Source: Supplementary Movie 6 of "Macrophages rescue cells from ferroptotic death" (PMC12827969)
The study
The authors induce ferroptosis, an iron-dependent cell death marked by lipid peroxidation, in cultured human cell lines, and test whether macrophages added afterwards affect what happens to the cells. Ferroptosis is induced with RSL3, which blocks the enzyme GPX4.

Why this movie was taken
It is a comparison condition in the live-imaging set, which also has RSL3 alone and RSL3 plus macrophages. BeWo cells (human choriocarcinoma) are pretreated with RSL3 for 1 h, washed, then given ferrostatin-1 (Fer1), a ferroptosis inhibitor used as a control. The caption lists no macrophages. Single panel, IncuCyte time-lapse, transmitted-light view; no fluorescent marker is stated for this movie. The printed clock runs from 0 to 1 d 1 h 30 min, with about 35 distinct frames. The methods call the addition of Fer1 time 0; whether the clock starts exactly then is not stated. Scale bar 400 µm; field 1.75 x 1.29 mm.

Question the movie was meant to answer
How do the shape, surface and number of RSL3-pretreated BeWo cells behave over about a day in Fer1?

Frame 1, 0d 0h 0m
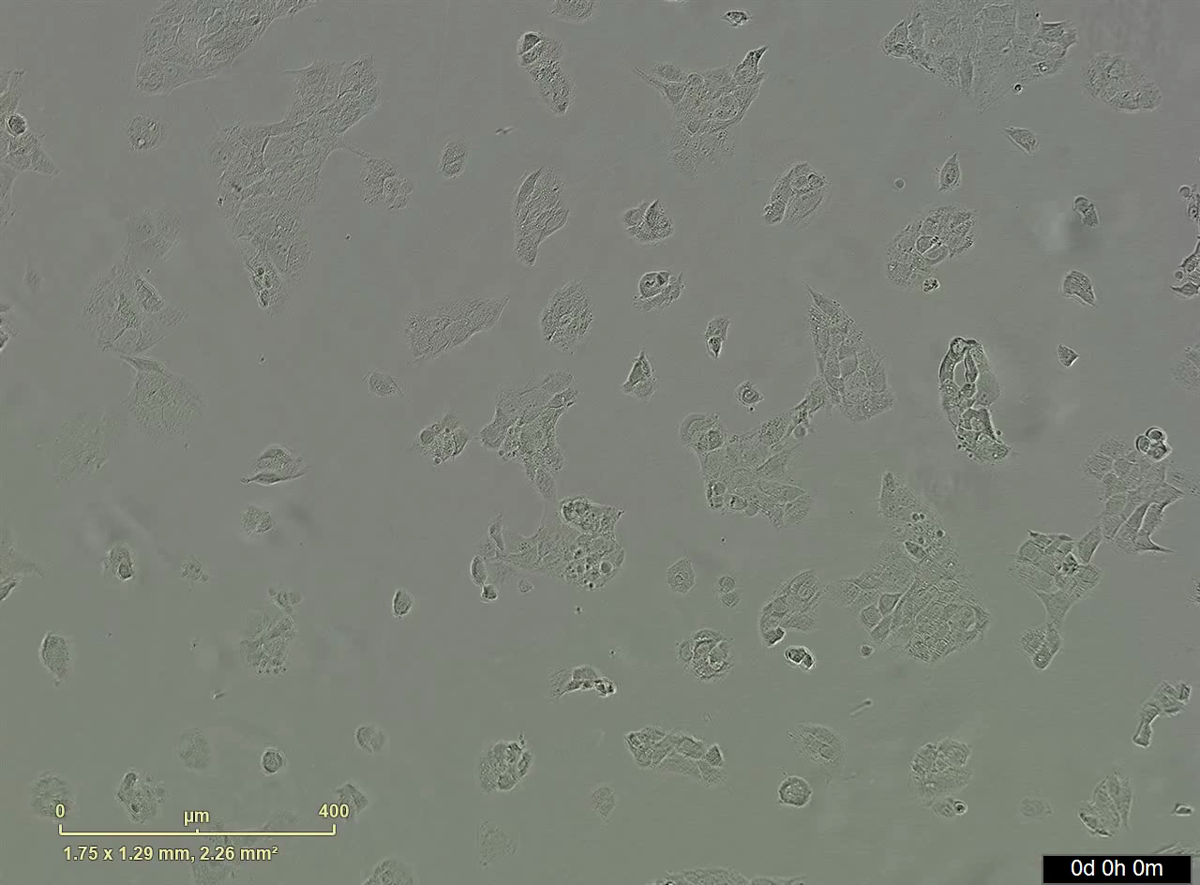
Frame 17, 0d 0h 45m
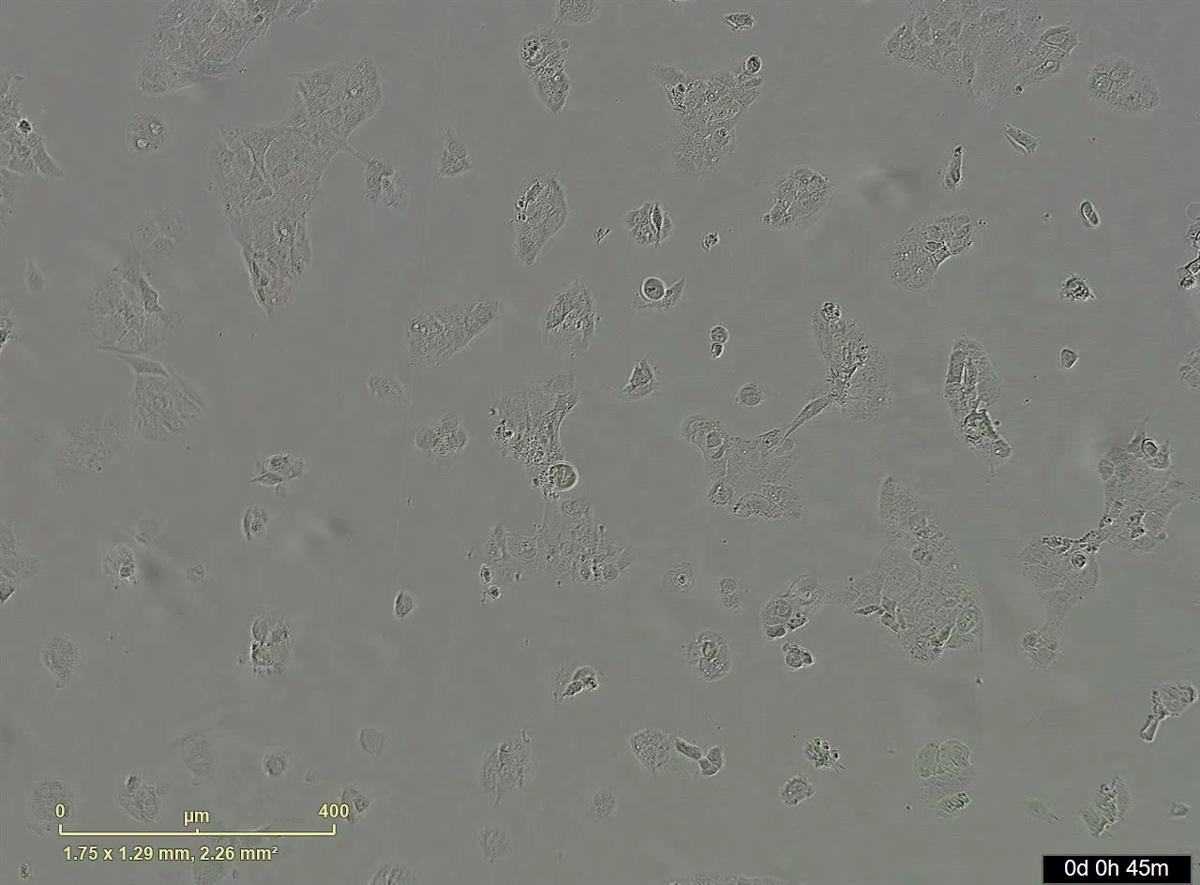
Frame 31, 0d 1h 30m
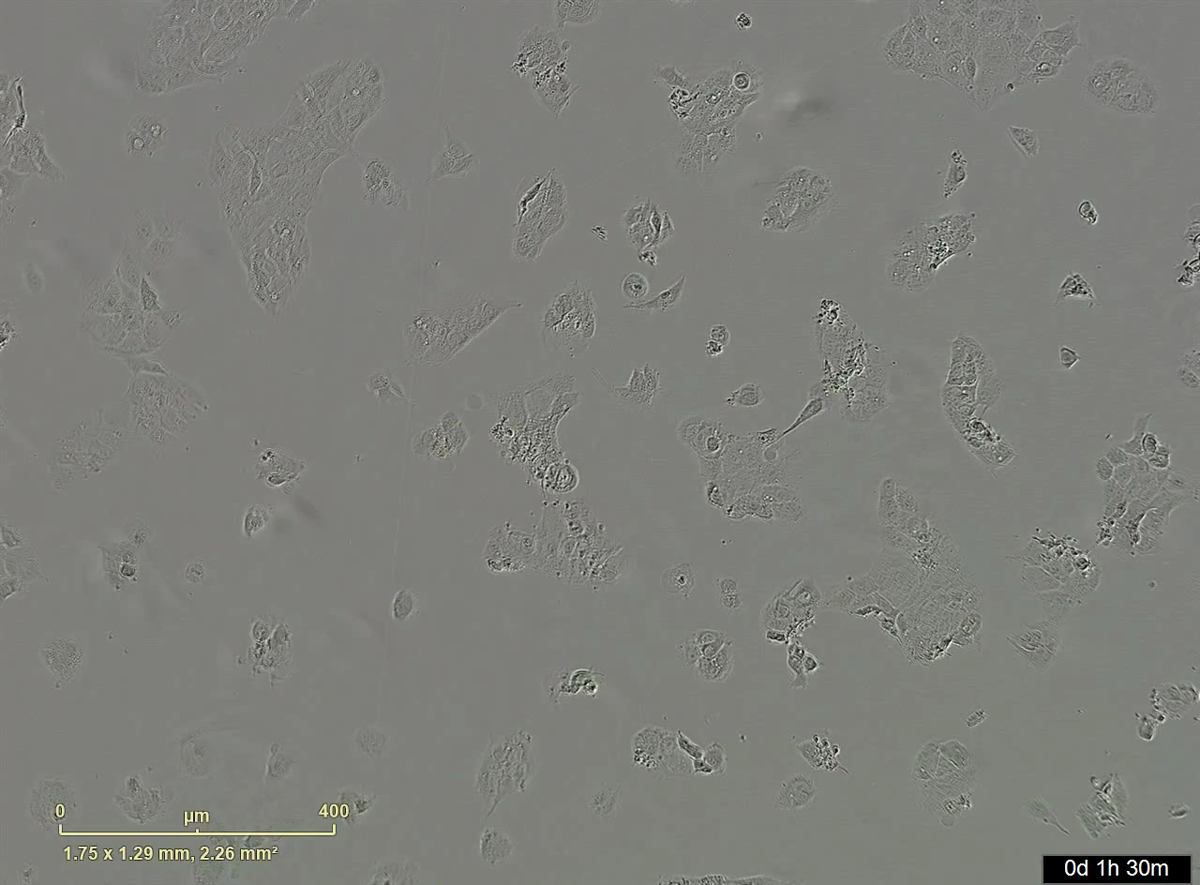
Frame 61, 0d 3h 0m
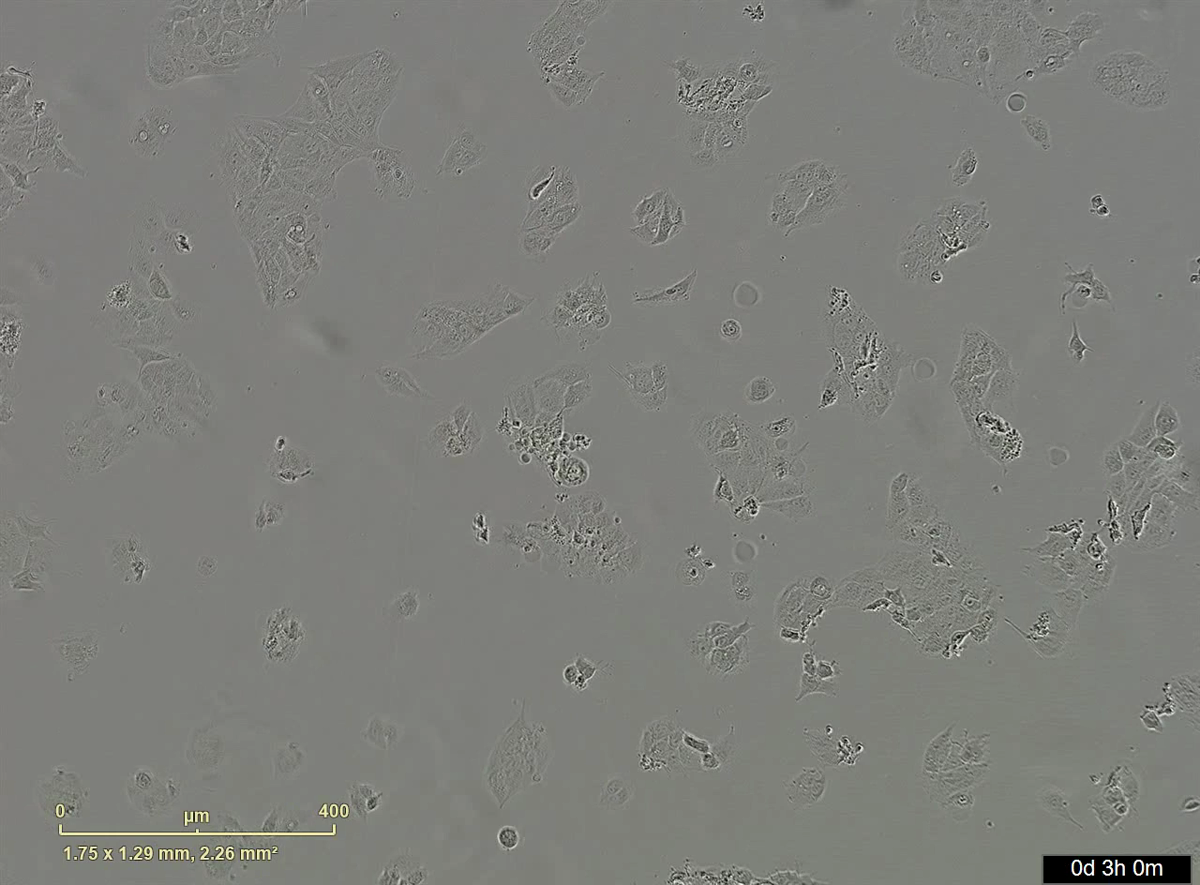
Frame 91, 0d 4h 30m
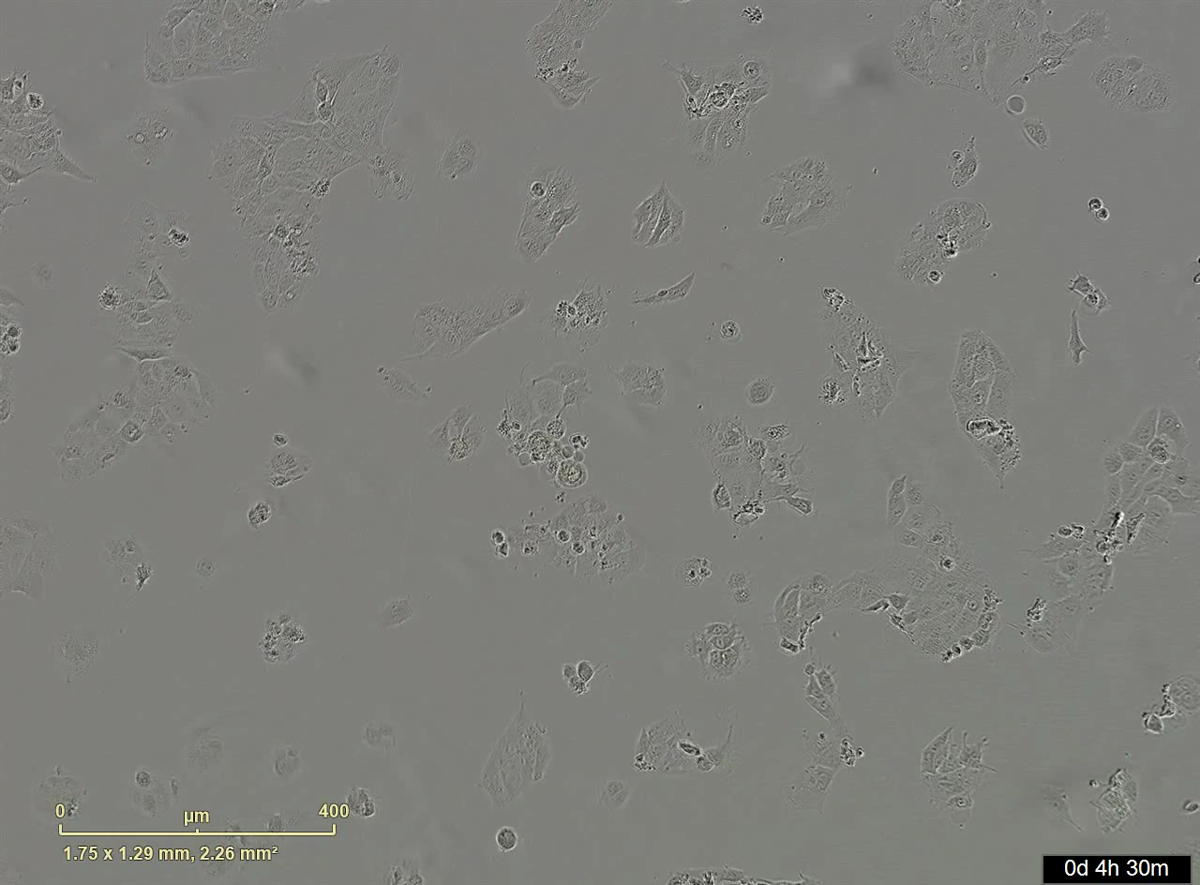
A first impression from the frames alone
A lone cell that looked knobbly and injured respread within about 90 min, then cycled through rounding and spreading for a day. Frames: the cell is smooth and polygonal at 0 h, rough and knobbly at 0 h 45 min, broader at 1 h 30 min, and spread with thin arms by 2 h 15 min to 3 h. It later contracts, tapers and rounds. By 11 h 15 min two bodies stand there: one becomes angular and the other granular. The angular one draws out a process, becomes a refractile sphere at 20 h 15 min, and by 23 h 15 min two low, flat, adjoining bodies occupy the site. Inference: a ferroptosis-like surface change may have reversed once Fer1 blocked peroxidation, which would put the point of no return after visible surface roughening. Ordinary contraction, post-mitotic blebbing or stress from the medium change could look the same, and identity through the two-body stage is uncertain.

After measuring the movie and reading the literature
A "recovering cell" is probably several cells
What looked like one injured cell smoothing out after a ferroptosis blocker was added becomes, in this one case, two spreading cells beside a rough body that carries a bubble and disappears, with a division-like event at the same spot many hours later.

The decisive tests cannot be run: this movie has no nuclear or membrane label, death dye or peroxidation probe, and frames are 45 min apart. Cell number at the start, death and cause are therefore inferred. Everything below concerns one site.

The first reader saw a lone BeWo cell turn knobbly after RSL3 and respread in ferrostatin-1. The shape change is seen; the single-cell recovery is not supported. After registration the target is smooth at 0 h and rough at 0.75-1.5 h. Its small neighbour does not roughen, so lighting or focus is not the cause.

At 2.25 h there are two flat bodies and a compact refractile body. From 3 to 4.5 h that body carries a clear balloon; by 5.25 h both are gone and two cells remain. Peak local roughness stays at 40-52 from 0.75 to 4.5 h and drops to 22.8 only when the body is gone. The roughest material left; it did not smooth. Against this, the total rough area shrinks from 1199 to 640 um2 before the body leaves, so some smoothing is possible. I put a separate body at about 70%, without deciding between a third dying cell and a shed part.

Other sites agree, weakly. Ten roughening events in this movie fall at seven sites. Leaving the target aside, none of six shows a knobbly single cell respreading: three stay rounded or granular, one is a strip, one an unscorable clump and one a division.

Later at the target, a granular body sits beside an angular cell from 12 h without respreading. The angular cell rounds at 20.25 h; two elongated bodies at 22.5 h become two flat joined cells at 23.25 h, shaped like divisions in the untreated movie.

The comparisons are limited. Control events resolve 4 of 4, mostly divisions. RSL3 alone gives none at the same threshold, but 14 at a lower one with 1 resolving, so its zero is not evidence. Thin arms also appear in RSL3 alone at two hand-picked sites, so arms do not prove rescue. Movies 1 and 7 cannot test the claim.

The general idea is known. The source plots delayed Fer1 rescue of BeWo, significant to 120 min and not at 240 min, and peroxidation lowered by Fer1. PMC6602333 followed rounded cells that recovered and divided after washout into Fer-1. A single swelling bleb is described in PMC8167089.

Nothing new is established. Whether cells can survive by shedding a rough part needs a membrane label, a nuclear reporter, a death dye and frames every 1-2 min. This cell cannot place the point of no return.

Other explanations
(1) One injured cell reversed by Fer1: about 8%. For: outline smoother by 3 h, rough area shrinks to 3.75 h; Fer-1 reversal known in other lines. Against: a rough body stays beside the smooth ones; 0 of 6 other sites do it.
(2) Two living cells shed a damaged, ballooning part and survived: about 12%, counted within the 70% above. For: body and balloon vanish, two cells stay. Against: rough patch about 25 um wide, cell-like in size; origin unseen.
(3) Post-mitotic blebbing, sisters at 2.25 h: about 7%. For: two similar cells. Against: flat at 0 h, no sphere seen (though 45 min gaps could miss it), control divisions are smooth spheres, balloon unexplained.
(4) Ordinary contraction or medium-change stress: about 10%. For: other cells in this movie and in RSL3 alone change shape early. Against: does not give the balloon body.
(5) Thin arms as rescue: weakened, because at least 2 hand-picked RSL3-alone sites (a single cell and a pair) also take on thin arms by 0.75-3 h. Not a frequency estimate.
(6) First-frame lighting: cannot make separate bodies; neighbour does not roughen.

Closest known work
Nearest: PMC6602333 (opened, passages). HT-22 cells rounded by glutamate or erastin regain normal shape after washout into Fer-1, over 96% survive (glutamate), and divide; HT-1080 over 90% (erastin). Same: washout, Fer-1, recovery, division. Differs: inducers, lines, smooth rounding, viability assays.
PMC8167089 (opened, passages): rounding and a single swelling bleb before rupture, prevented by Fer-1. Same: balloon shape. Differs: late rescue not in the passages read.
PMC12827969 (source, opened): Fig. 4c delayed-Fer1 window.
PMC9622947 (not opened; abstract): ESCRT repair delays regulated death.
LEFT AS NEW: nothing established; only the unproved option that roughened RSL3-treated BeWo cells survive by shedding a part.

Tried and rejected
My first statement that RSL3 alone had no roughening events depends on the threshold: at thresholds 10, 12, 14, 16, 18 it has 31, 14, 7, 3, 0 events, of which 3, 1, 1, 0, 0 resolve; main has 33, 26, 18, 13, 10 (12, 7, 4, 3, 4 resolve); control 15, 10, 10, 8, 4 (9, 8, 8, 7, 4 resolve). Movie 5 also has lower contrast. The zero is therefore not used as evidence. The low-threshold RSL3 events that resolve were not inspected by eye. The detector finds control divisions but cannot separate division from injury and merges clumps. Movie 7 census dropped. Late time labels in a check are one step off; a check is corrected. High-roughness area is 2.8-6% of field with Fer1, 0.5-1.8% in control, 0.8-2.7% in RSL3 alone: one field each, contrast uncalibrated, not interpreted. Three targeted searches gave nothing closer than PMC6602333.

